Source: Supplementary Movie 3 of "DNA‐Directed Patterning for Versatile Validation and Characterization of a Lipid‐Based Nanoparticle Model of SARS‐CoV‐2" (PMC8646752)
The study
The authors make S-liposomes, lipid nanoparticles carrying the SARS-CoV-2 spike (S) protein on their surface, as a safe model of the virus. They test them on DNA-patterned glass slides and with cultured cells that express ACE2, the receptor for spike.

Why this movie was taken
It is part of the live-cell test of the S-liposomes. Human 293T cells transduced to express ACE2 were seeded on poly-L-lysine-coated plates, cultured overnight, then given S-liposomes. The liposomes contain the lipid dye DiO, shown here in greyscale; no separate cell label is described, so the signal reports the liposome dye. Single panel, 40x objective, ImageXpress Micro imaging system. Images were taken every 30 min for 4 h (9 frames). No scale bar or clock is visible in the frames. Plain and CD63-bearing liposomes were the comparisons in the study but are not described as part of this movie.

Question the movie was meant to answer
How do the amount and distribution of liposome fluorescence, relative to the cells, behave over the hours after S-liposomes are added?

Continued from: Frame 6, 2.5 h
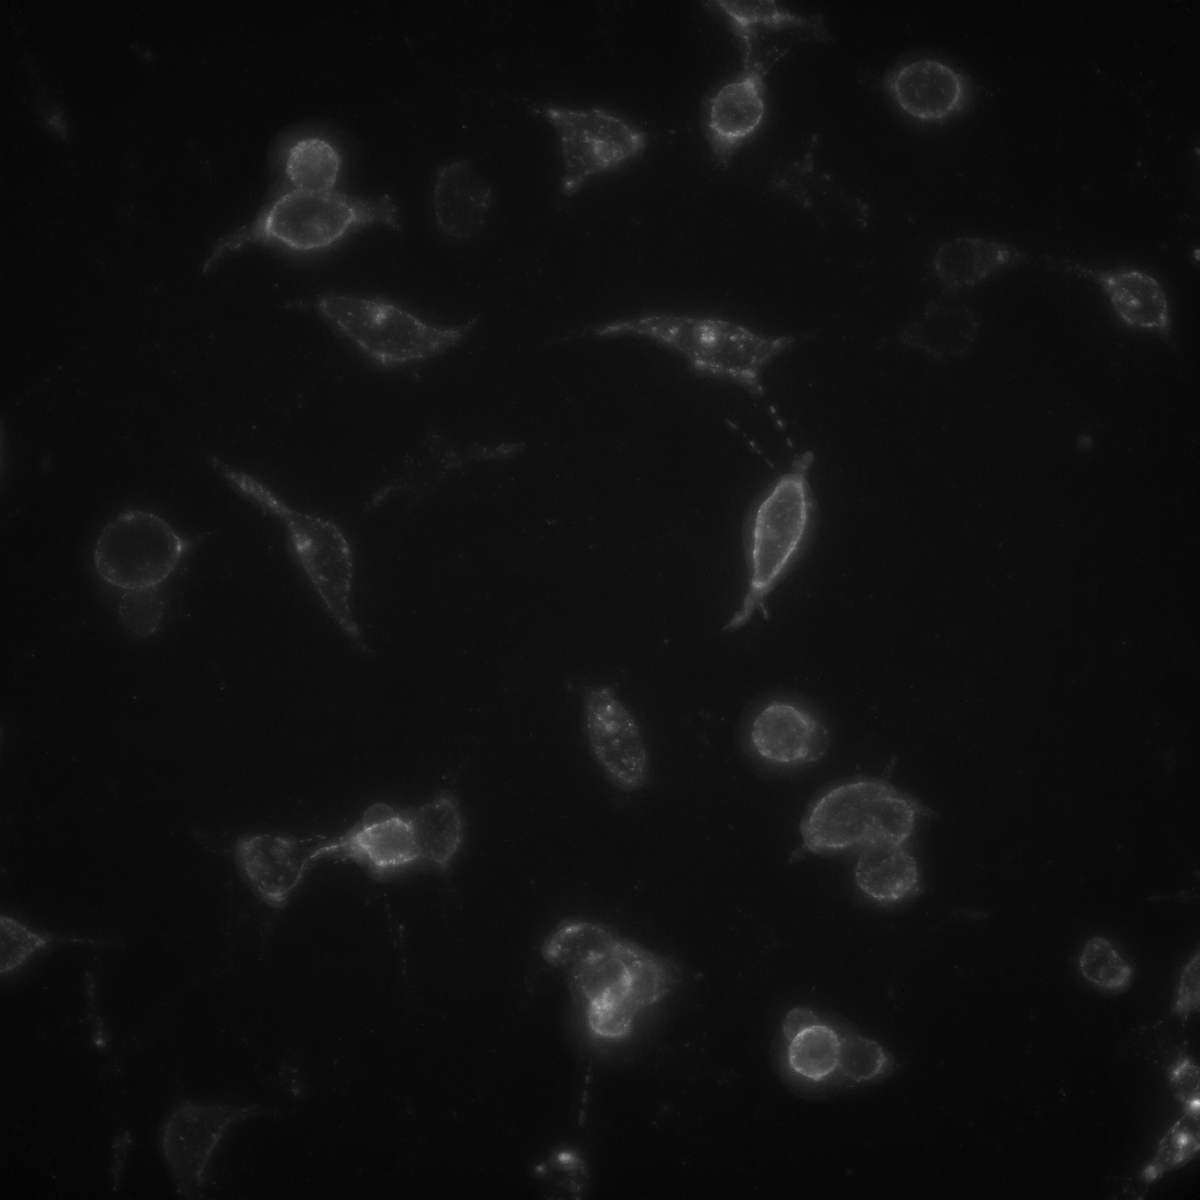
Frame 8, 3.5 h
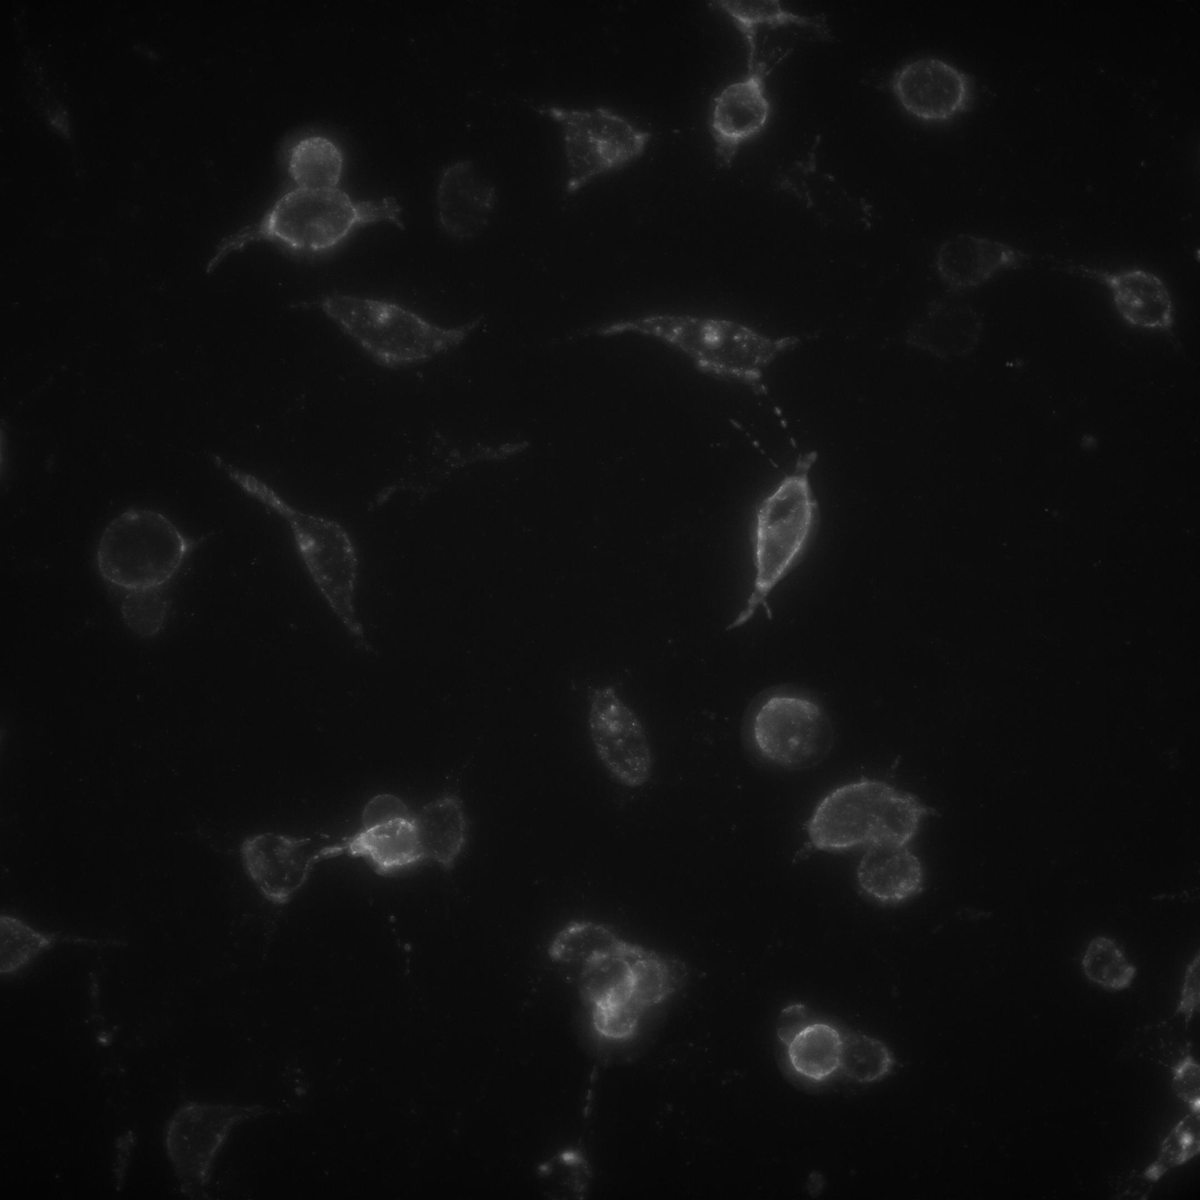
Liposome lipid stays on its plateau over this hour, while a few cells remodel their surfaces. The level total again averages opposite trends: the bright cell of the three-cell row keeps gaining, while several spread cells lose a little, by bleaching or dye loss. Their central clusters and the oval cell's puncta persist, so any endosomal pool is neither growing strongly nor emptying.

The clearest change is in the domes. The one in the three-cell row has widened by nearly a third and now spans about two-thirds of its cell's width. The isolated round cell's small side bulge has become a broader, faint dome with a thin smooth outline. Swelling of membrane freed from the cortex would explain both; slow blistering can signal stress, but most cells keep their shape.

Below the three-cell row, the travelling bead has moved outward by another third of a cell width and now looks like a small ring, and a second ring has formed where the neighbouring strand lost its cell end. Strands that detached and are gathering their membrane into vesicles would fit.

The elongated cell's interior now looks brighter around a darker patch, perhaps its nucleus or a vacuole.

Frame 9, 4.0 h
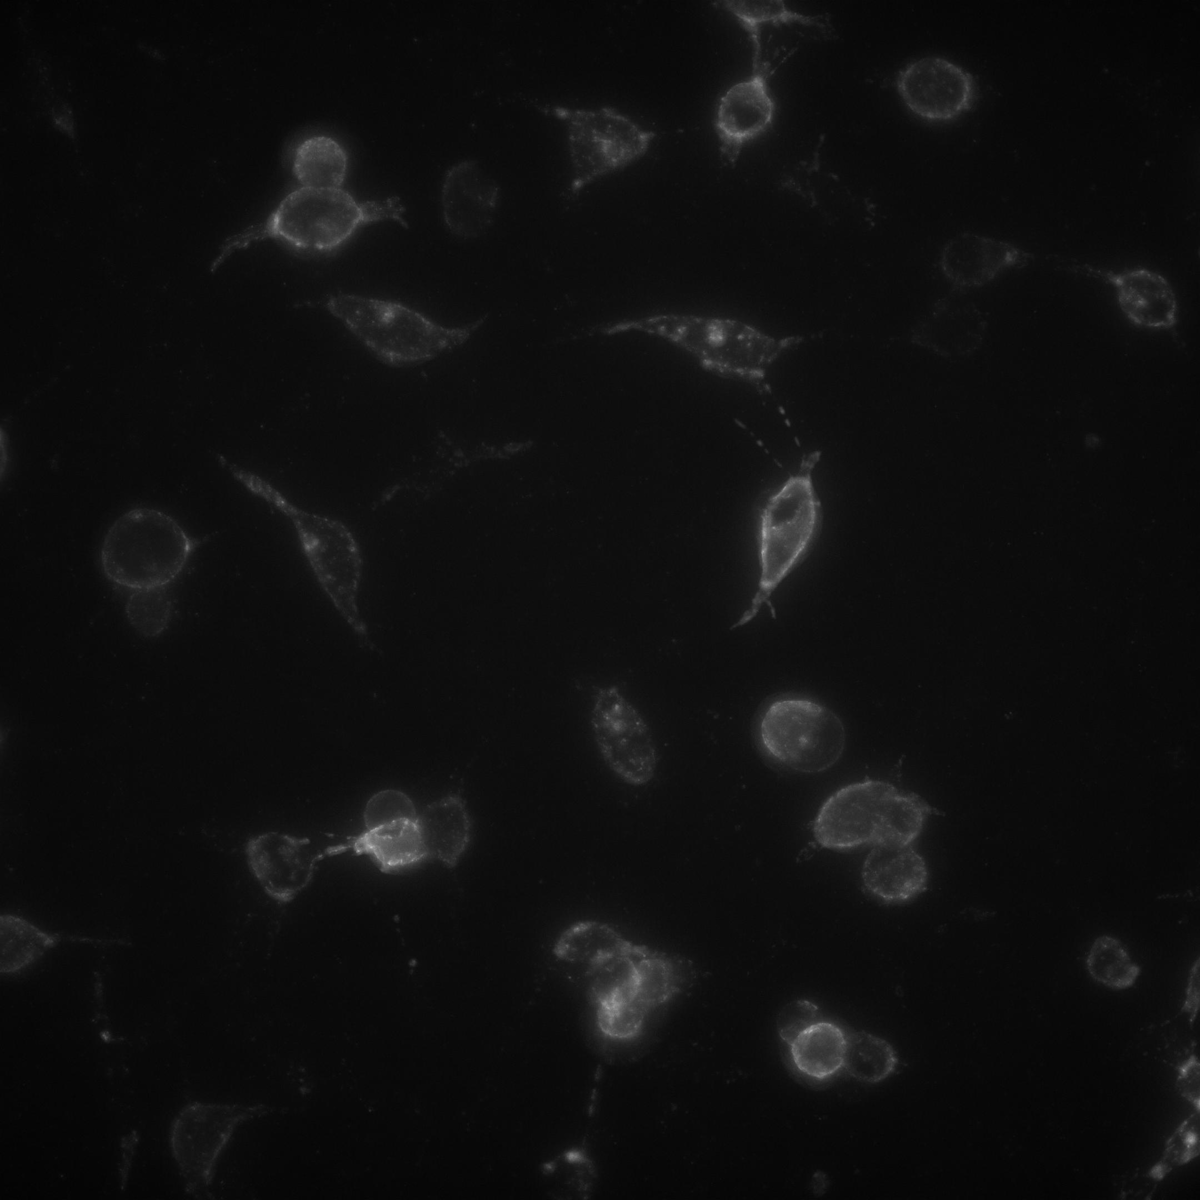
Liposome lipid stays on its plateau through the last half hour, slipping slightly in spread cells, while two rounded cells keep swelling. The isolated round cell's dome is now broad and smooth along one side, edged by a clear labelled line, and its brighter contents lie displaced toward the other side. The dome in the three-cell row is wider again, about four-fifths of its cell's width. Steady growth rather than repeated short cycles suggests fluid-filled membrane detached from the cortex, probably a stress sign, though its cause is unknown.

The domes are informative about the dye. Their faint outlines suggest that some DiO has entered the plasma membrane, while their dim interiors fit most of the body's signal lying in bound particles or organelles excluded from them.

The bead below the three-cell row has moved outward again and merged with a still bead in its path, as expected if a detached strand gathers material while shortening; a swelling sliding along a membrane tube could look similar. Beads between the other two cells stay put, and central clusters persist.

Overall, cells loaded dye for about two hours, then held it; without controls, spike–ACE2 dependence and true internalisation remain unproven here.

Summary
ACE2-expressing 293T cells collect lipid from spike-bearing liposomes, probably first at the plasma membrane, then partly in internal compartments. At 0.0 h the cells carried only faint rims and puncta. By 0.5 h they were about four times brighter, and spread cells held large clusters that look like endosomes gathered near the cell centre. Loading continued in shrinking steps, by almost half to 1.0 h, a quarter to 1.5 h and a tenth to 2.0 h, and levelled off by about 2.5 h. Meanwhile rims became more continuous, clearest in the elongated cell. DiO moving into the plasma membrane by exchange, fusion or recycling could explain this. The total then stayed level to 4.0 h, but some cells still gained while spread cells faded slightly, so supply had not simply run out everywhere. Central clusters dimmed by a fifth or more from their early peak yet persisted. Many cells shortened their processes early, then several extended them again by 2.0 h. A few rounded cells raised smooth domes, largest at 4.0 h, but most kept their shape.

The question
The movie answers the question partly. Of the plateau level, cells held about a tenth at 0.0 h, under half at 0.5 h, two-thirds at 1.0 h, 85% at 1.5 h and 95% at 2.0 h; the paper's second field at this magnification follows nearly the same course. Distribution shifted from faint puncta to rims and central clusters (0.5 to 1.0 h), then to smoother outlines with persistent puncta. Dots on the bare substrate also increased to about 2.5 h, so some liposome sticking does not need a cell. The field moved before 0.5 and 1.0 h and focus may have changed, so the size of the earliest rise is uncertain. Without a membrane or endosome label, internalisation is unproven. Without plain liposomes or cells lacking ACE2, so is spike–ACE2 dependence.

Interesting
First, neighbouring cells handle the dye differently. The elongated cell and the bright cell of the three-cell row gain dye until 3.0 to 4.0 h and have smooth rims, while the oval cell stays punctate and peaks by 2.0 h. The difference is clear; fusion or lipid exchange versus endocytosis is a guess, and focal depth contributes. Confocal stacks with endosome markers, ACE2 staining and a fusion-dequenching assay would test it.

Second, domes grow steadily on the isolated round cell and in the three-cell row, where the dome widens from half to four-fifths of its cell's width between 2.0 and 4.0 h. They could be membrane detached from the cortex, a stress sign. I am confident of the growth, less of the mechanism, and cannot assign a cause. Actin and viability dyes, with untreated and unilluminated controls, would help.

Third, beads on the strands between two cells barely move, but a bead on a strand trailing from the three-cell row travels outward by over half a cell width from 1.5 to 4.0 h, becoming ring-like, and a second ring forms on the adjacent strand by 3.0 h. Detached retraction fibres shortening into vesicles is my guess; migrasomes, vesicles that grow on retraction fibres (PMC11473597), are an alternative. Imaging every few seconds with actin and tetraspanin labels would decide.

